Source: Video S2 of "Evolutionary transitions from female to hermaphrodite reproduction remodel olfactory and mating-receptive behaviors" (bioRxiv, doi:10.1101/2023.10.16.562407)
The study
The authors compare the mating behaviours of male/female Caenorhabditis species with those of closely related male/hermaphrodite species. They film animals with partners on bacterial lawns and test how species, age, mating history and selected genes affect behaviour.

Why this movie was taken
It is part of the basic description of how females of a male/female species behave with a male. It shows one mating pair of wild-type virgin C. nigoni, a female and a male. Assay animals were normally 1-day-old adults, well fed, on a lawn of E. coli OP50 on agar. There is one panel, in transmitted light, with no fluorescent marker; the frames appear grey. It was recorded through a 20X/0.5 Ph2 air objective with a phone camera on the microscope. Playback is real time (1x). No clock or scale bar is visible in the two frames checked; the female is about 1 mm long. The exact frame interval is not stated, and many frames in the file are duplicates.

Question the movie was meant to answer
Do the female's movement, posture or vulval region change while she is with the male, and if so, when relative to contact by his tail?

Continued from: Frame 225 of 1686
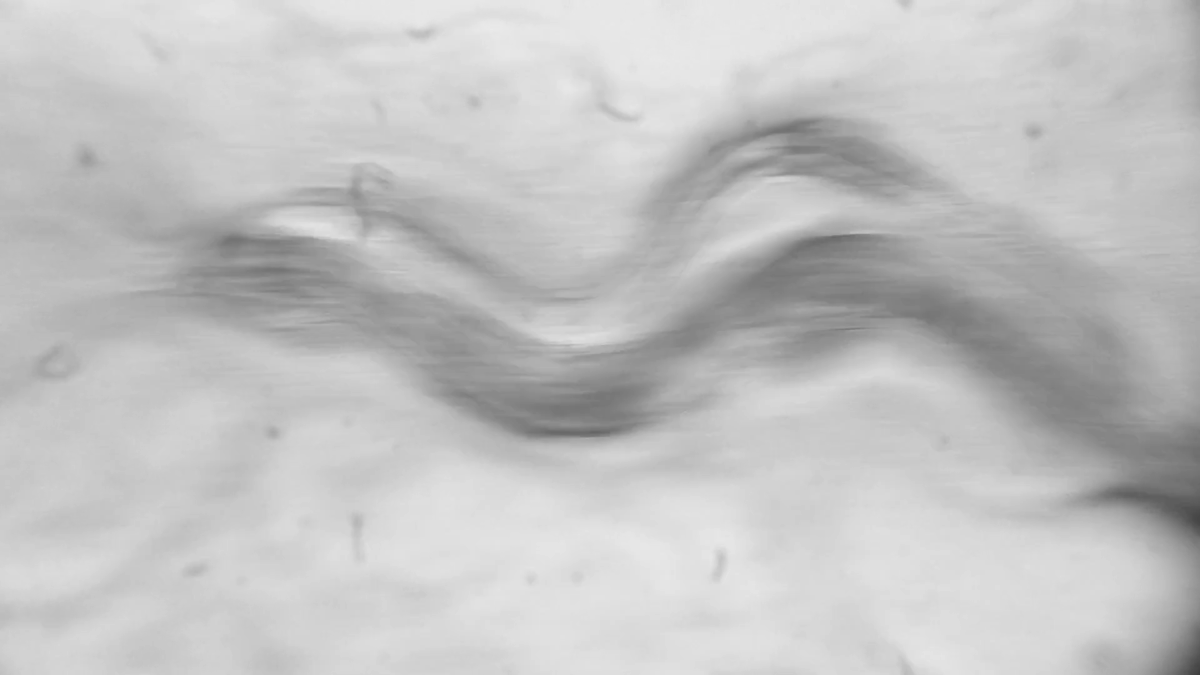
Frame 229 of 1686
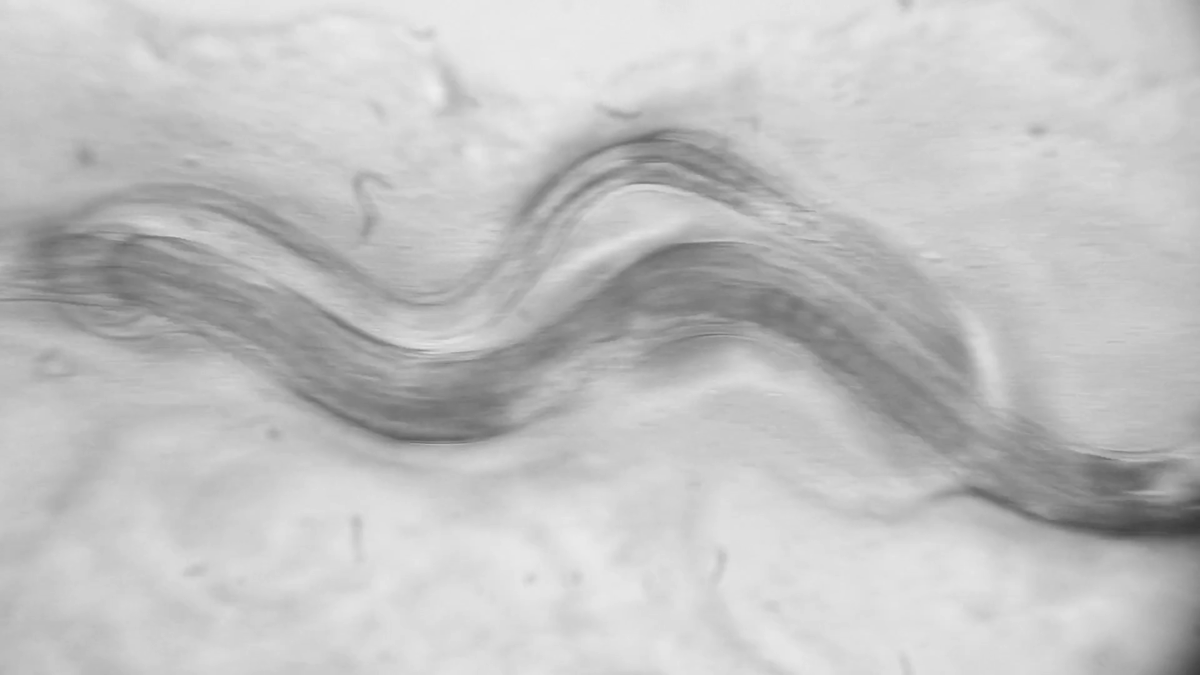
Neither worm can be seen to start a new action while the agar is moved. Both bodies shift together by nearly two female body widths, and the smeared lawn texture shifts with them, so this cannot be counted as crawling by either animal. Her bends keep nearly the same spacing, with no sign of a strong body-wall wave, although slow backing could be hidden in the blur.

A small hooked mark stays fixed as the pair slides past, so it is debris in the optics and not part of either worm. The male's turn does not depend on it: as blur eases, his body can be seen crossing hers in a broad loop at her posterior end, with his tail on her ventral side. He has therefore completed the turn that lets him scan the side carrying the vulva.

The tissue around her probable vulva shows no clear opening, so there is still no vulval response to relate to tail contact.

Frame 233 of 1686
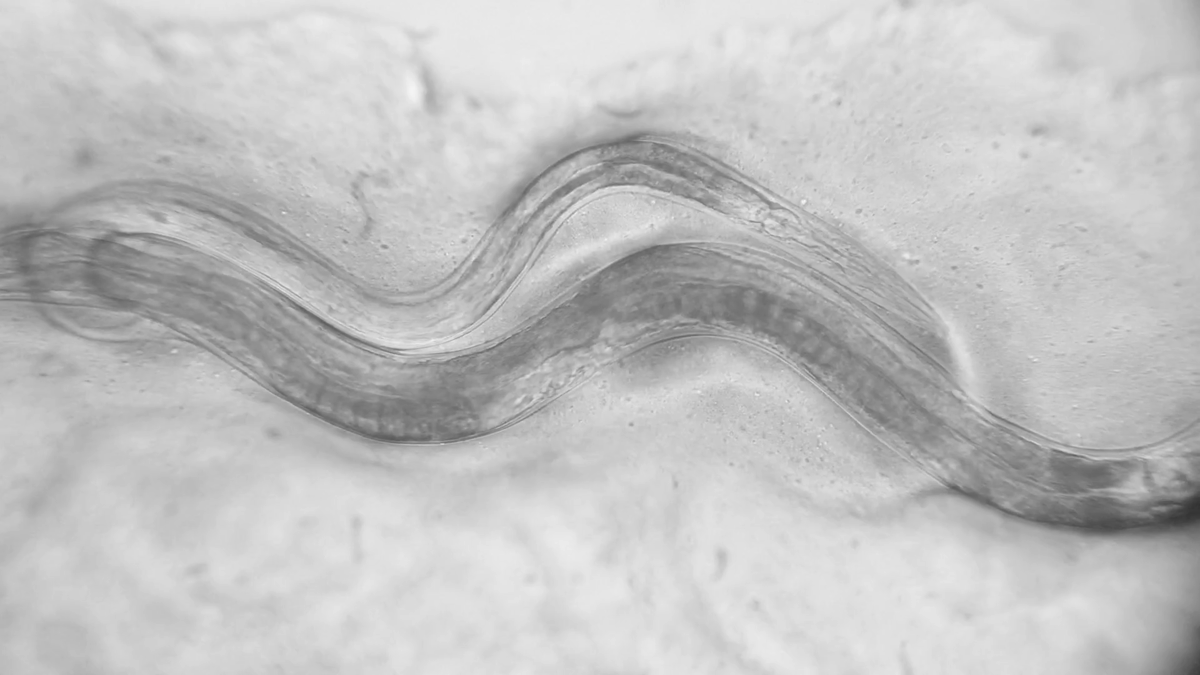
The male has completed his turn around her posterior body, and the female is nearly still in shallow bends. His body loops across hers near her tail, and his own tail now lies beneath her on the ventral side, the side that carries the vulva. The agar settles as the blur clears, and her crests stay in place to within a small fraction of a body width. Any backing is small, and this interval is too brief to call her immobilised.

The sharper view confirms which end is which. The male's dark gut ends abruptly at pale tissue on the flank opposite her vulva, and a pale, tapering end the length of a pharynx lies there, so this is his head. It points toward her head while his tail has gone round her other end.

Granular tissue, probably uterus, lies between her gut and the ventral cuticle near the probable vulva. I see no gaping slit, and no tail is against it.

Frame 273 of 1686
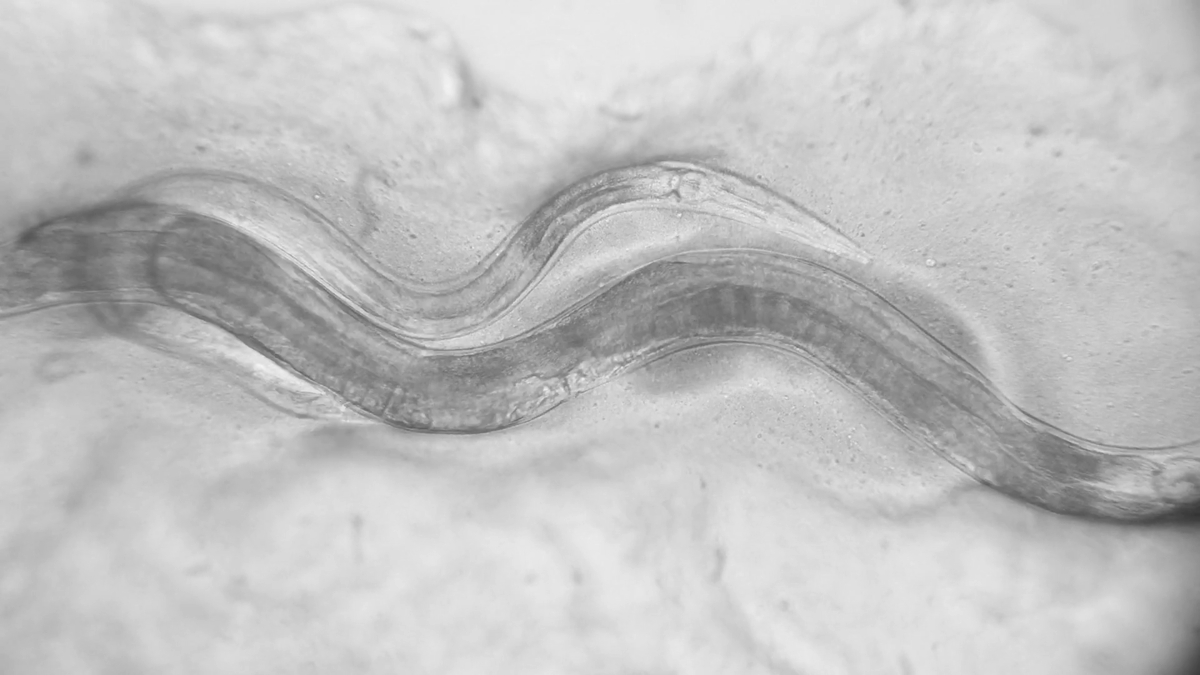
The male is still backing, and his tail is sweeping along the female's ventral side toward her vulva. His head withdraws along her opposite flank by about two of his own body widths, while his pale tail emerges beyond the coil at her posterior and slides headward pressed to her cuticle. The two opposite movements show him running backward around his own bend, the tail-first scanning known from *C. elegans*, probably guided by ray contact. A clear terminal bulb where his gut ends confirms the withdrawing end as his head.

The female also backs: relative to the lawn, her probable vulva and gut shift tailward by about half a body width, mostly late, while her bends stay in place. This brings her vulva toward his tail, but such slow backing preceded his approach and need not be help. About two of her body widths still separate them, and her slit shows no clear opening, so this is a useful pre-contact baseline.

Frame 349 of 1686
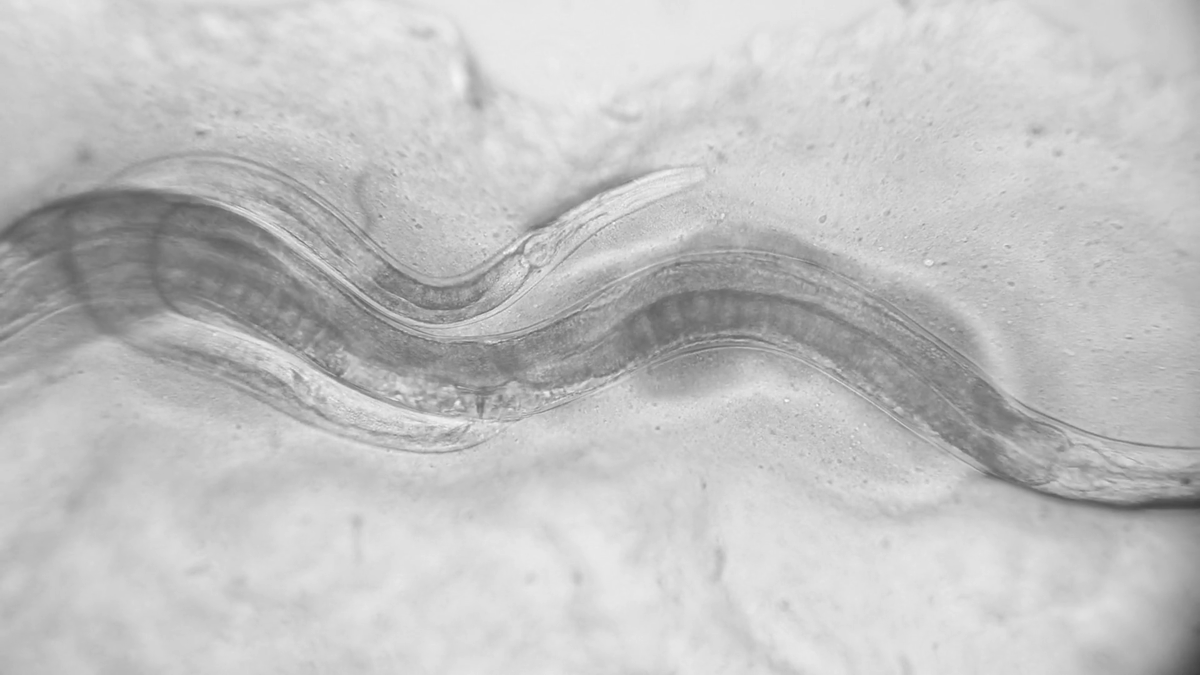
The male has brought his tail to the female's vulva, giving the movie its first contact between the two. He backs steadily around his coil: his pharyngeal bulb and head withdraw along one flank while his blunt tail advances along the opposite, ventral side. By the end its tip overlaps, and slightly passes, her slit. Dark streaks inside the tail are probably retracted spicules, but insertion is not visible.

The female is still moving. Her vulva and gut slide tailward toward his coil, she then creeps headward by about a quarter of a body width, and as he arrives she backs again, ending nearly one body width tailward of where she began. Her bends hold their places throughout. Both animals close the gap, and she shows no immobilisation before or at his arrival. The pharyngeal bulb beyond the far end of her gut confirms which end is her head.

Her slit becomes darker and broader as his tail overlaps it, but it still spans the full depth from the uterus to a flat, unbroken cuticle. The vulva is therefore closed, or only beginning to respond, at the moment of contact.

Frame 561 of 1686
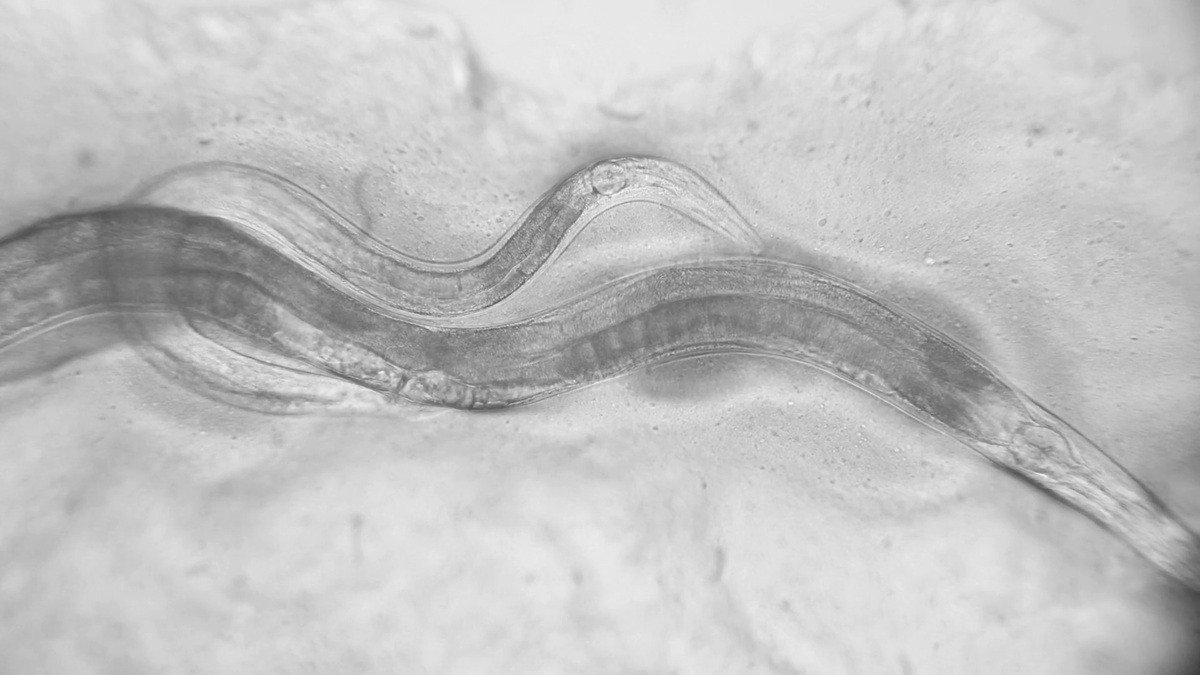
The female's vulva opens within moments of contact with the male's tail, and her crawling then nearly stops. Between about frames 352 and 400 the outer end of her slit is drawn inward and the cuticle breaks into a notch under his tail. Pale bands fan from it toward her head and tail, and the tissue between uterus and cuticle shortens to about a third of its earlier depth while rounded masses bulge on either side. This is what contraction of the anterior and posterior vulval muscles would produce, though pressure or spicule prodding by his tail could add to it. By about frame 424 the cuticle outline has closed again and the slit is narrow but remains shorter than before.

The opening coincides with a burst of backing: her vulva moves tailward by about one body width, his tail rides with it, and his head is pushed outward around his coil. A slow headward drift of less than half a body width follows, in which tail and vulva stay together. This shared movement in both directions suggests grip, perhaps with spicules prodding or inserted, but spicules cannot be resolved. Her neck straightens and her main bends become almost steady, her clearest slowing so far, after his arrival.

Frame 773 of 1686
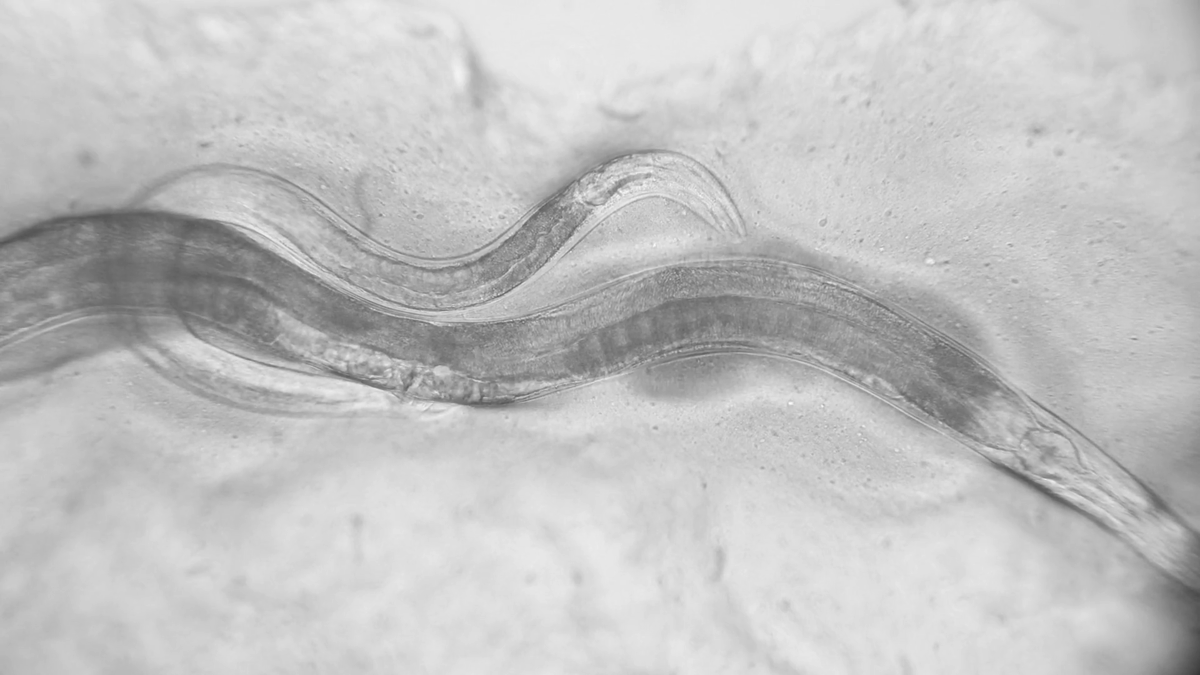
The female now stays almost immobile while the male's tail remains at her vulva, the longest quiet spell so far. Her bends hold their places, and her vulva and pharynx creep headward by only about a tenth of a body width. No locomotor wave is apparent, so her body-wall muscles are probably keeping a posture. In other male–female *Caenorhabditis*, males are reported to sedate females; that could contribute here, as could his physical hold.

The male keeps his tail anchored, and his head and the front of his gut draw back slightly toward his coil, mostly late, with his neck bending more tightly. This is probably a small backing effort that keeps pressure on the vulva, perhaps with spicule prodding.

Her slit persists as a narrow dark line between rounded pale tissue for most of the interval. From about frame 745 its walls splay into a dark-edged V, broad at the inner end, while the cuticle stays closed around his tail. Vulval muscles or inserted spicules could be holding the lumen apart; the spicules themselves are not resolved, and no sperm transfer is visible yet.

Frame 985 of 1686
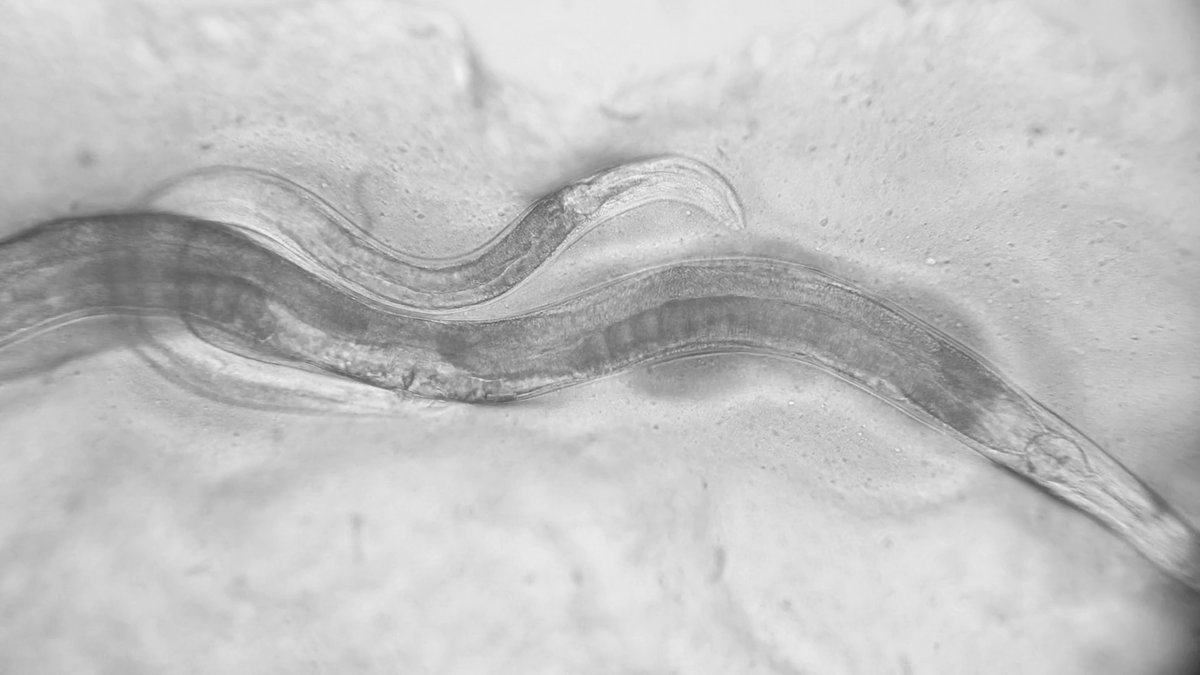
The female's uterus fills above the vulva while the pair stays locked, probably because the male is transferring sperm and seminal fluid. From about frame 785 a pale, finely textured mass appears at the inner end of her splayed slit. By about frame 900 it has grown into a rounded dome that pushes the dark gut aside by about a quarter of a body width, and it then stops growing. Her cuticle and dorsal outline hold still throughout, so roll, focus or crawling does not explain it. In *C. elegans*, sperm is likewise delivered through the vulva into the uterus, about 17 seconds after spicule insertion (PMC1564418). The sperm cells are not resolved here, so the identity of the material is inferred.

She holds her posture almost without crawling, so her quiet state now spans two long intervals; her pharyngeal bulb creeps headward by only a few hundredths of a body width. Sedation by the male, her own response to contact and his physical hold could all explain this. The slit keeps its dark V shape beside his anchored tail. His free head repeatedly straightens and curls toward her flank, so his neck muscles are active while his tail holds station.

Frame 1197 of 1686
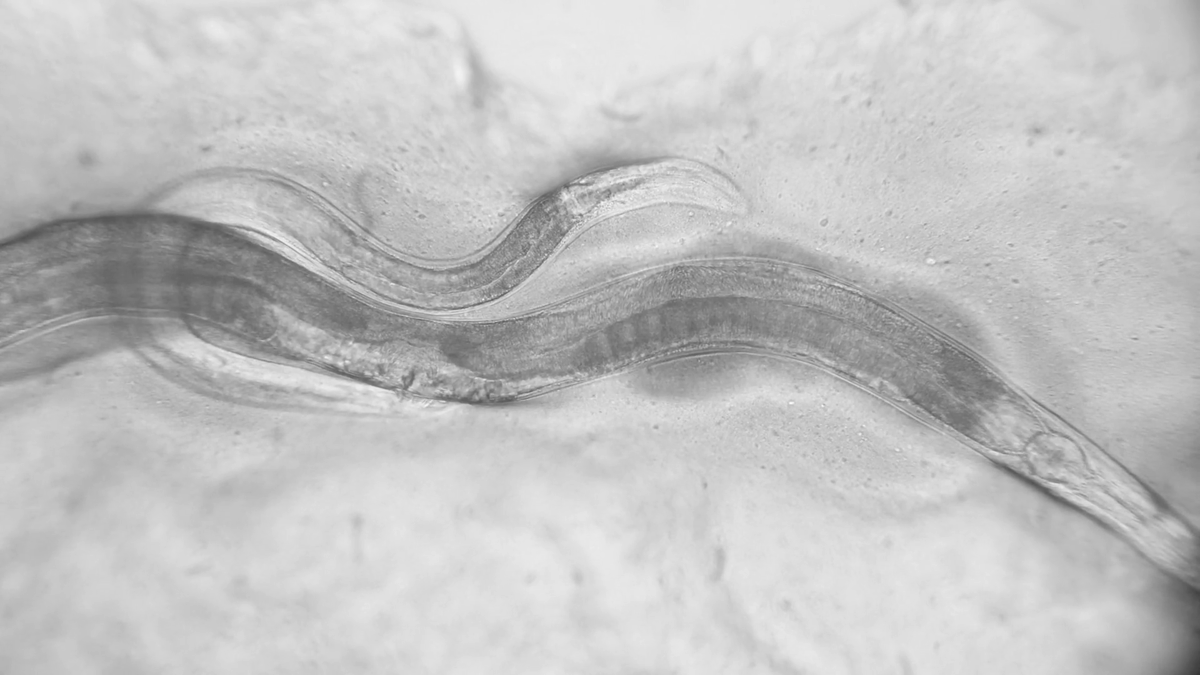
The female now stays still through a third long interval, with the male's tail held beside her vulva. Her vulval slit, gut bands and pharyngeal bulb keep their places to within what I can measure, so even the slight headward creep has stopped. Her neck lies beyond the male's coil and looks free to bend, yet it stays still too. That makes his physical hold alone a weaker explanation and favours her own motor circuit being quiet, whether through a response to contact or sedation by the male. This movie cannot separate those two.

The male keeps his coil and tail anchored while his head first curls more tightly, then straightens, then partly bends again. The front of his gut does not shift overall, so these are neck bends rather than backing or thrusting. His head muscles are active while his tail holds its station.

Her slit keeps its dark-walled V, and the pale, finely textured dome above it neither grows nor drains. The material that entered her uterus, probably ejaculate, is therefore retained, and no further filling is visible.

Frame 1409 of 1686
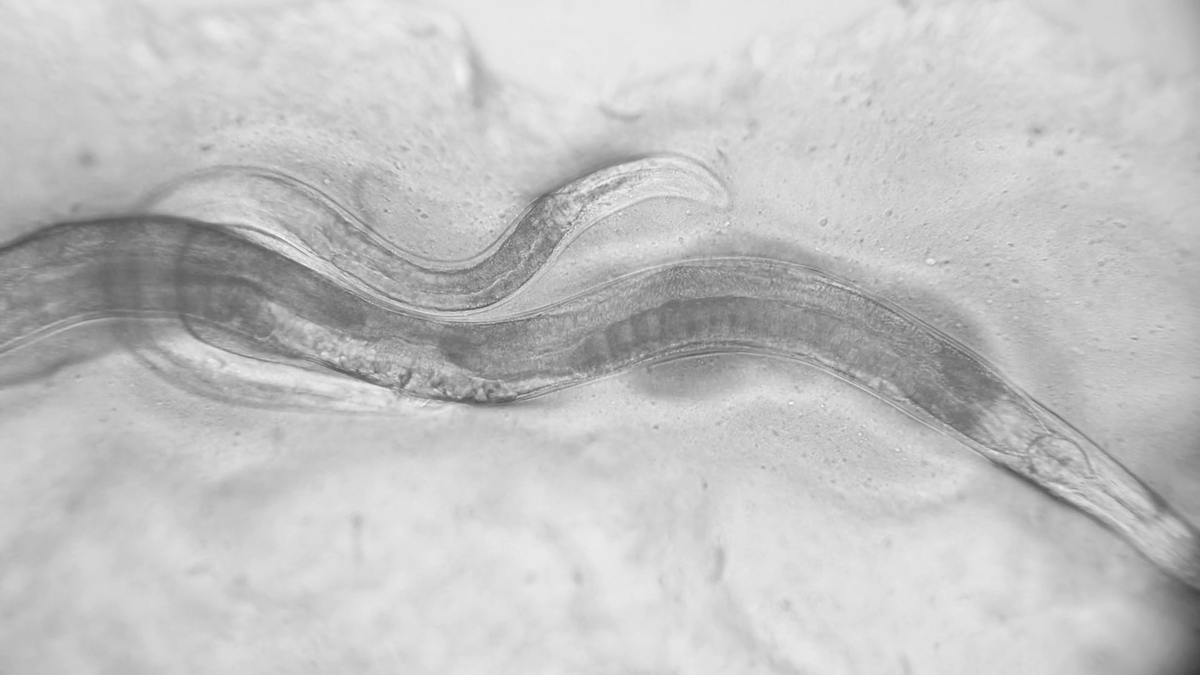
The female stays immobile through a fourth long interval. Her gut bands and pharyngeal bulb hold their places, and even her free neck does not bend, so her quiet state lasts as long as his tail stays beside her vulva. Her motor circuit is probably still suppressed, by contact or by something from the male.

The male keeps his coil and tail in place. His head curls toward her and straightens as before, but now the front of his gut also draws back toward the coil by roughly a third of his body width. This is therefore a small backing adjustment added to his neck bends, and it may keep his tail pressed to the vulva.

The pale dome above her vulva keeps its size and brightness, so probable ejaculate stays in the uterus without obvious further filling. The ventral tissue on both sides gradually looks coarser, with more rounded granules, which could be material spreading or mixing within the uterus, though slight roll could also explain it. The slit is still a dark-walled V.

